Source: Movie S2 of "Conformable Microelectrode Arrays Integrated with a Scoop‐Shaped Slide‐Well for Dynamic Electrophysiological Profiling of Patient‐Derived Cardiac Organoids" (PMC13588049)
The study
The authors grow 3D cardiac organoids from human induced pluripotent stem cells of healthy donors and Duchenne muscular dystrophy (DMD) patients, and place them on a thin, flexible six-channel microelectrode array (MEA) in a moulded PDMS slide-well to record electrical activity and film motion.

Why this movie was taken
It belongs to the video-based motion analysis of DMD organoids during drug testing. E-4031 blocks the hERG potassium channel. Two panels are shown side by side: left, E-4031 (-); right, E-4031 (100 nM). They appear to be the same organoid before and after drug, but this is not stated outright. Images are grayscale transmitted light with no fluorescent marker; the organoid is the large dark body. Yellow labels at the start of the movie mark the slide-well, the 6-channel MEA and the organoid. The movie is labelled 2x speed; no clock is printed. The methods give a 0.15 s interval for motion analysis images. Scale bars 500 µm.

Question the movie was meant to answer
How does the DMD organoid move without and with E-4031, and does the timing, regularity or form of its motion differ between the two panels?

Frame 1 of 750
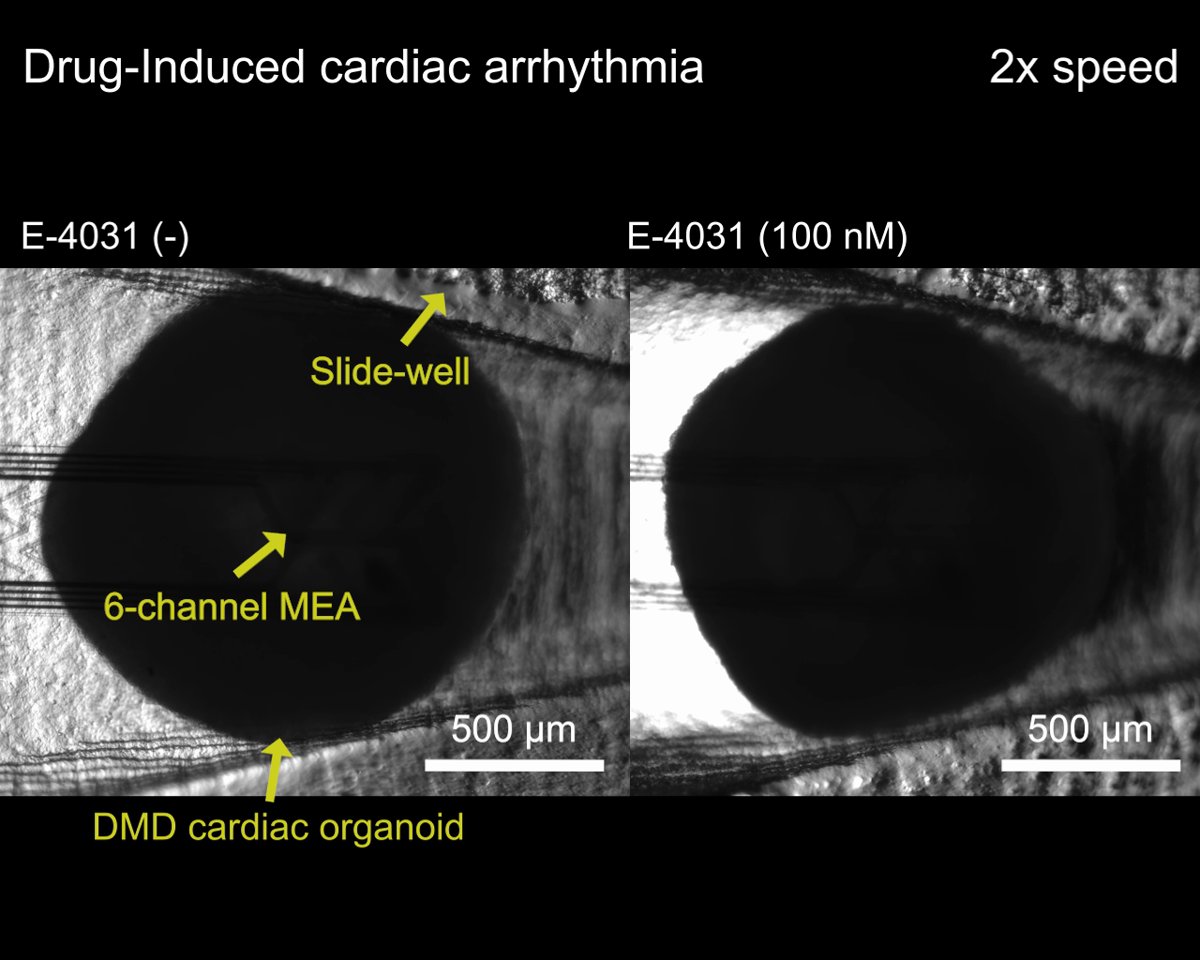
The organoid is a ball of human heart tissue, about 1.3 mm across, grown from a DMD patient's iPSCs and resting on a thin electrode film in its slide-well. It is thick enough to block nearly all transmitted light, so its margin and the film beneath will have to report contraction; the membrane voltage and calcium that drive it stay invisible here.

In such tissue, spontaneously active cardiomyocytes fire, gap junctions spread the action potential, and calcium entry triggers release from the sarcoplasmic reticulum, so the sarcomeres shorten almost together. Potassium current through hERG (IKr) then helps repolarise the membrane, calcium is cleared and the tissue relaxes. Cardiomyocytes lacking functional dystrophin have a weaker link between cytoskeleton and membrane, and in other studies often handle calcium abnormally. E-4031 removes IKr, which should prolong the action potential and can allow early afterdepolarisations, so beats might come slower, last longer or turn irregular.

Both organoids are intact and compact, with the electrode leads running beneath them. The drug-exposed one tapers more toward one end and has a slightly rougher free edge, but brightness and position also differ, so I would not credit this to E-4031. One frame cannot show whether either is contracted or relaxed.

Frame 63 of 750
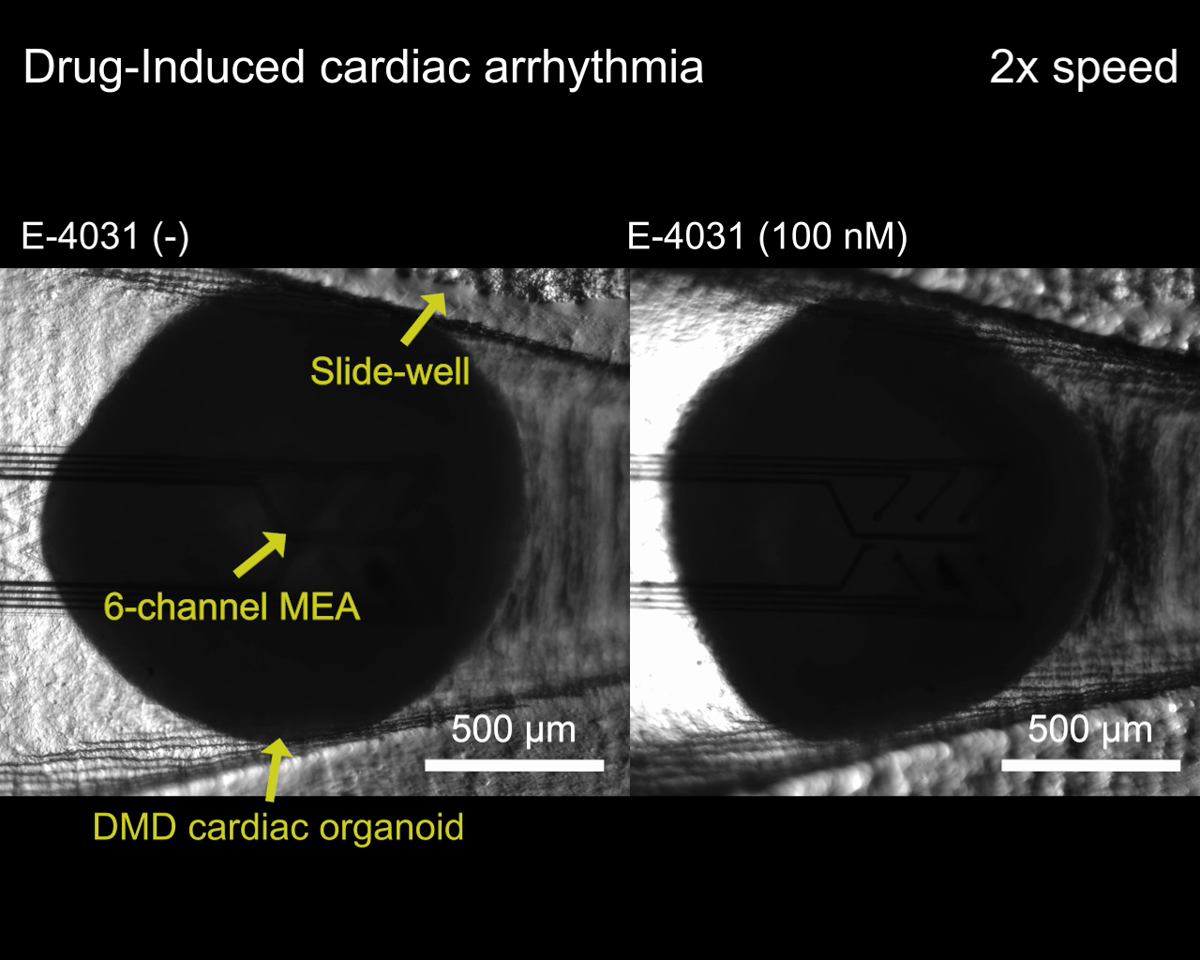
The drug-exposed organoid is already beating, while the untreated one rests. The exposed tissue starts with the film beyond its far end dark, as if pulled. After a partial lightening and re-darkening around frames 5 to 9, its lead-side margin moves out by about 12 µm as the film lightens. It then contracts again from about frame 29: the margin draws back in by roughly 10 µm, and the film darkens within a few frames and takes longer to lighten. Fast shortening followed by slower release is what a calcium transient should produce. The early hesitation could be an aftercontraction before release is complete, but it is too brief to separate from an uneven step in the recording.

From about frame 50 its leads and electrode tips sharpen while its margin and the rigid well soften, so the plane of focus drops from the tissue edge to the film. The rougher edge and stronger taper noted earlier were at least partly due to focus.

The untreated tissue keeps the same outline against its film and leads throughout, so its cardiomyocytes have probably not fired and their sarcomeres remain relaxed.

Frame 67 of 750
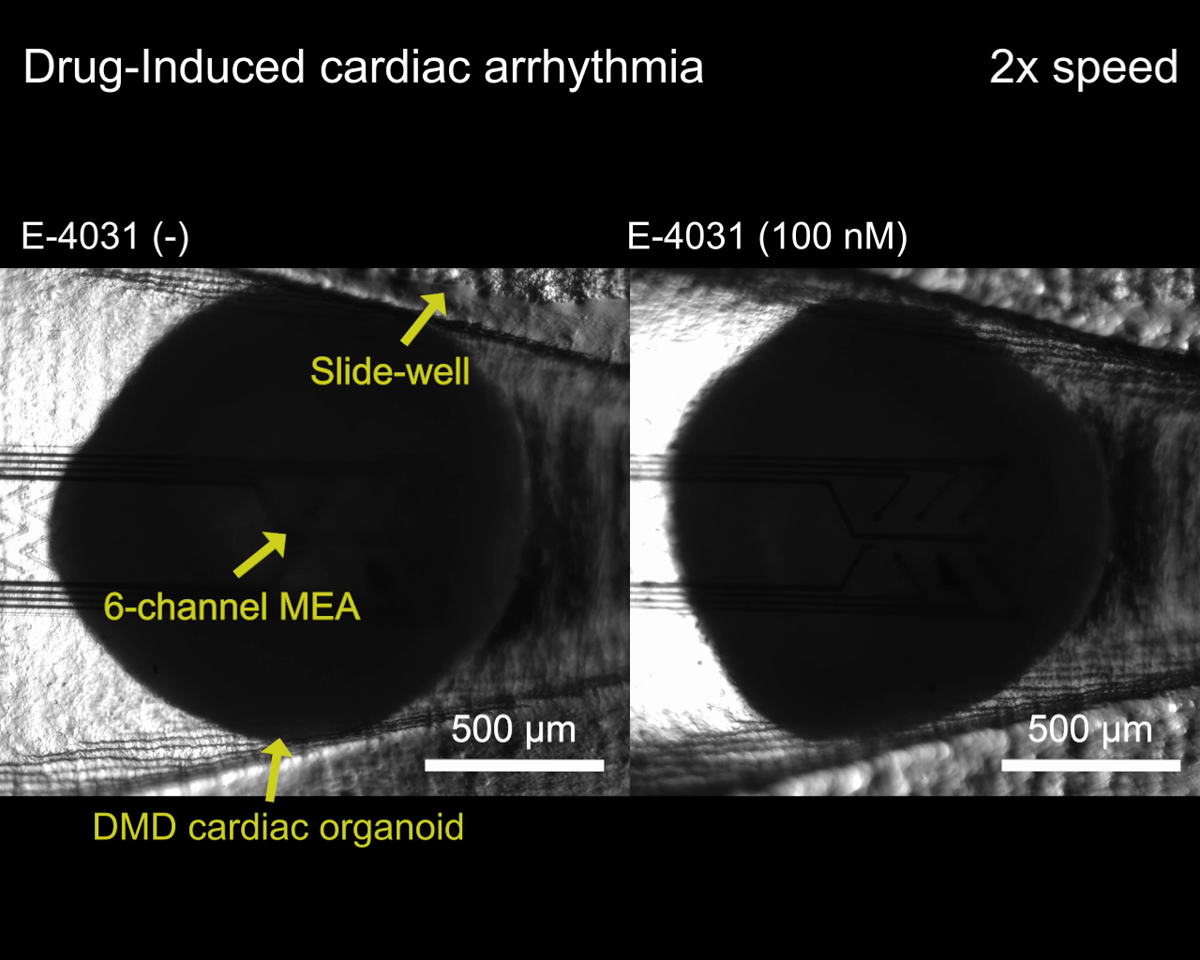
Both organoids now contract, and nearly together. The untreated lead-side margin draws in by roughly 25 µm and becomes more pointed, with about half of that in the first frame. The film beyond its far end then darkens, most likely because the tissue's pull bends or tilts it and redirects the transmitted light. Since leads and well stay in place, this is not stage drift. The far margin stays almost where it was; it only seems to spread because the darkened film merges with the silhouette. Shortening is therefore expressed mainly at the lead-side end. Underneath, an action potential has probably spread through the coupled cardiomyocytes and released calcium to drive their sarcomeres.

The drug-exposed organoid also shortens: its lead-side margin moves in by about 10 µm while the film by its far end darkens. This is its second clear onset, about 33 frames after the last, whereas the untreated tissue is only now giving its first. The coincidence says nothing about coupling, because the panels are separate recordings.

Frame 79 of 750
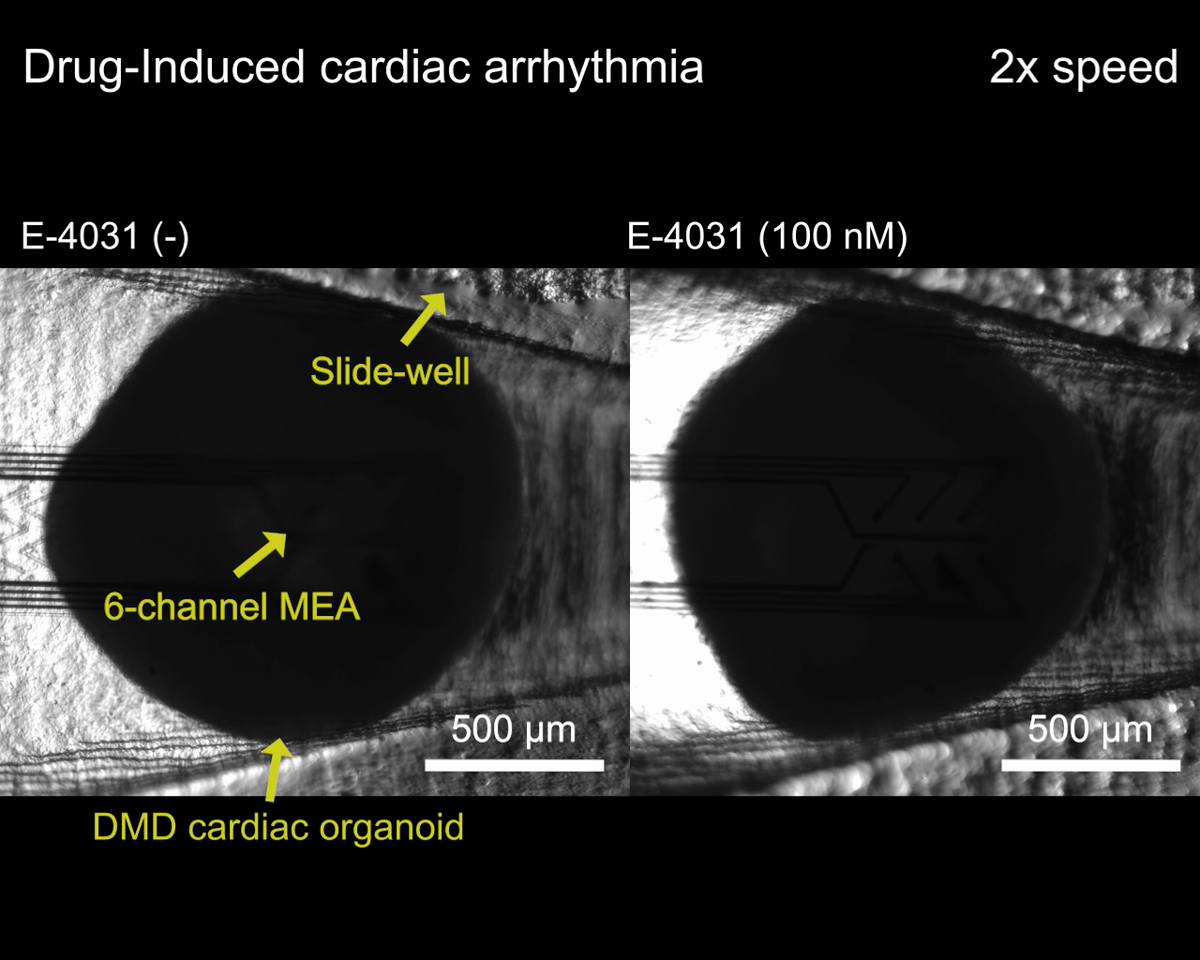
The untreated organoid reaches its peak, holds it briefly and then lets go quickly. Its lead-side margin draws in to about 35 µm in all by frames 71 to 73, stays there to about 75, then moves back out by roughly 25 µm while the film beyond the far end lightens. A dark speck on its flank makes the same journey, about 23 µm in and most of the way back, so tissue is moving and not just the contrast at its edge. The cardiomyocytes have probably repolarised, partly through IKr, and calcium is being pumped back into the sarcoplasmic reticulum and out of the cells, letting crossbridges detach. Recoil of the film may help. Relaxation is still incomplete.

The drug-exposed organoid also passes through its peak. Its margin moves in another 5 µm or so by frame 73, for about 16 µm in all, and its film then lightens more than halfway back by the end. Even with IKr blocked this contraction is releasing without a long hold, though it has moved the margin only about half as far as the untreated beat.

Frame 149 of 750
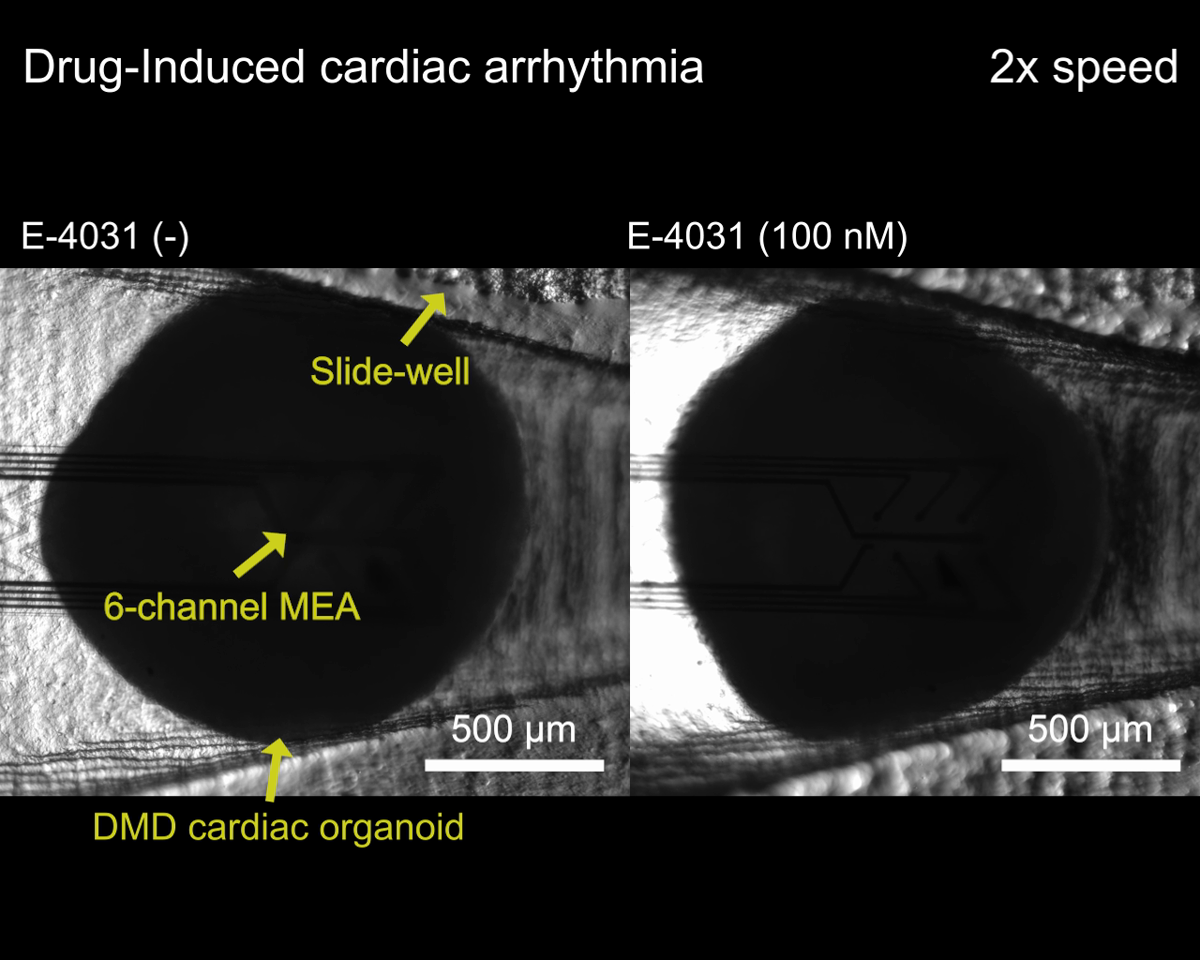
The untreated organoid finishes relaxing and then rests. Its lead-side margin moves out by a further 10 µm or so, nearly all early in the interval, regains its blunter profile and settles slightly beyond its starting position. The return slows into a plateau, as expected when calcium has fallen, the last crossbridges have detached and film and tissue have recoiled. No second beat follows, so the rest is already several times longer than the contraction.

The drug-exposed organoid finishes its release and then beats twice more, starting near frames 92 and 122. Each time its lead-side margin draws in by about 15 µm and the film beyond the far end goes dark, then both return more slowly. Onsets are now about 30 frames apart, and there is no flat rest between beats: the film goes on lightening until the next contraction begins. Rapid firing under IKr block has been seen elsewhere; E-4031 depolarised some human iPSC-cardiomyocyte clusters and raised their firing rate [PMC3396384]. That may be happening here, but voltage is not visible.

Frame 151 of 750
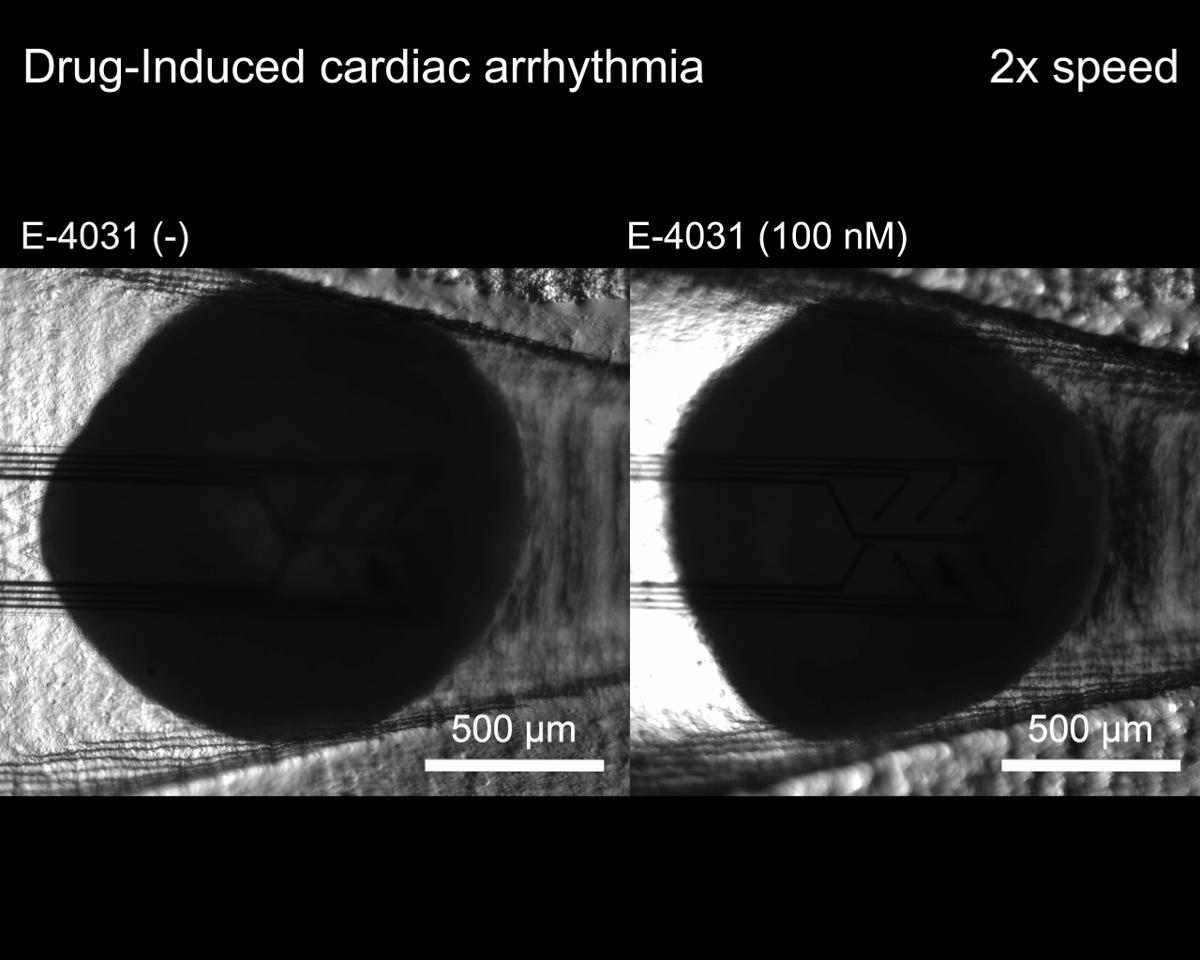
The untreated organoid does not visibly move over these two frames. It stays in the rest that followed its first beat, with both ends where they were and the film beyond its far end no darker, so its sarcomeres probably remain relaxed.

The drug-exposed organoid is in the last part of a relaxation. The film beyond its far end lightens slightly more and its lead-side margin creeps out by about a micrometre, continuing the slow release of the beat that began near frame 122. Calcium is probably still being cleared and crossbridges are detaching, with film recoil helping. The interval is too short to add anything about rhythm.

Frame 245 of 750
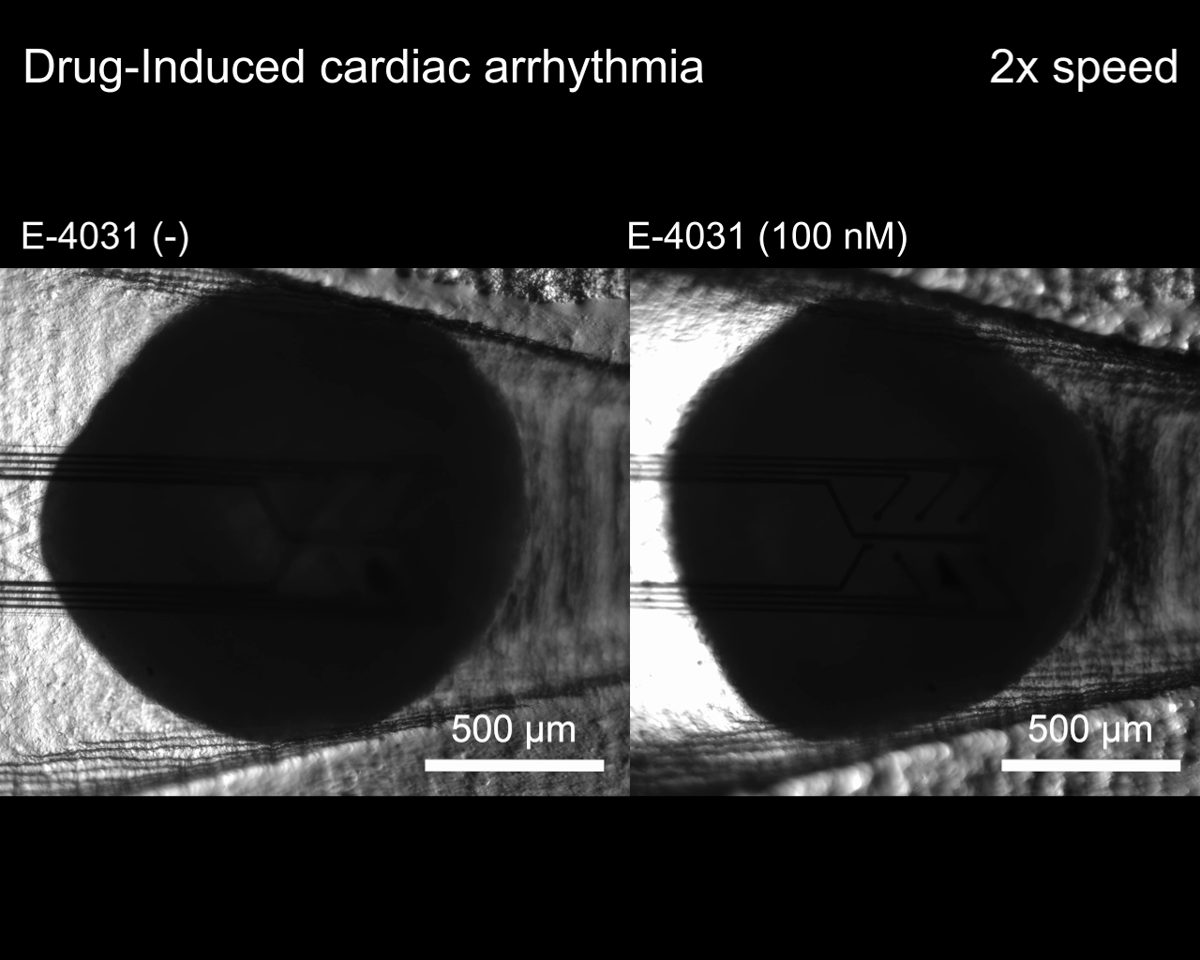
The drug-exposed organoid beats three more times while the untreated one stays at rest. Its contractions start near frames 156, 187 and 220, each drawing the lead-side margin in by about 12 to 15 µm and darkening the film beyond the far end, then releasing more slowly. The latest is most of the way through its release at the end. Spacing is about 31 to 34 frames, so this is a fast and fairly steady rhythm rather than scattered extra beats. The electrodes beneath keep their position, so the tissue is moving over its film and the view is not shaking. A depolarised pacemaker focus, repeated afterdepolarisations or a circulating wave could all produce such a train, and motion alone cannot separate them.

The untreated tissue keeps its blunt, relaxed profile, and the film beyond its far end does not darken. Its quiet period is now many times longer than its contraction, which points to slow or intermittent pacing. Slow spontaneous firing is known in DMD iPSC-cardiomyocytes [PMC6378185].

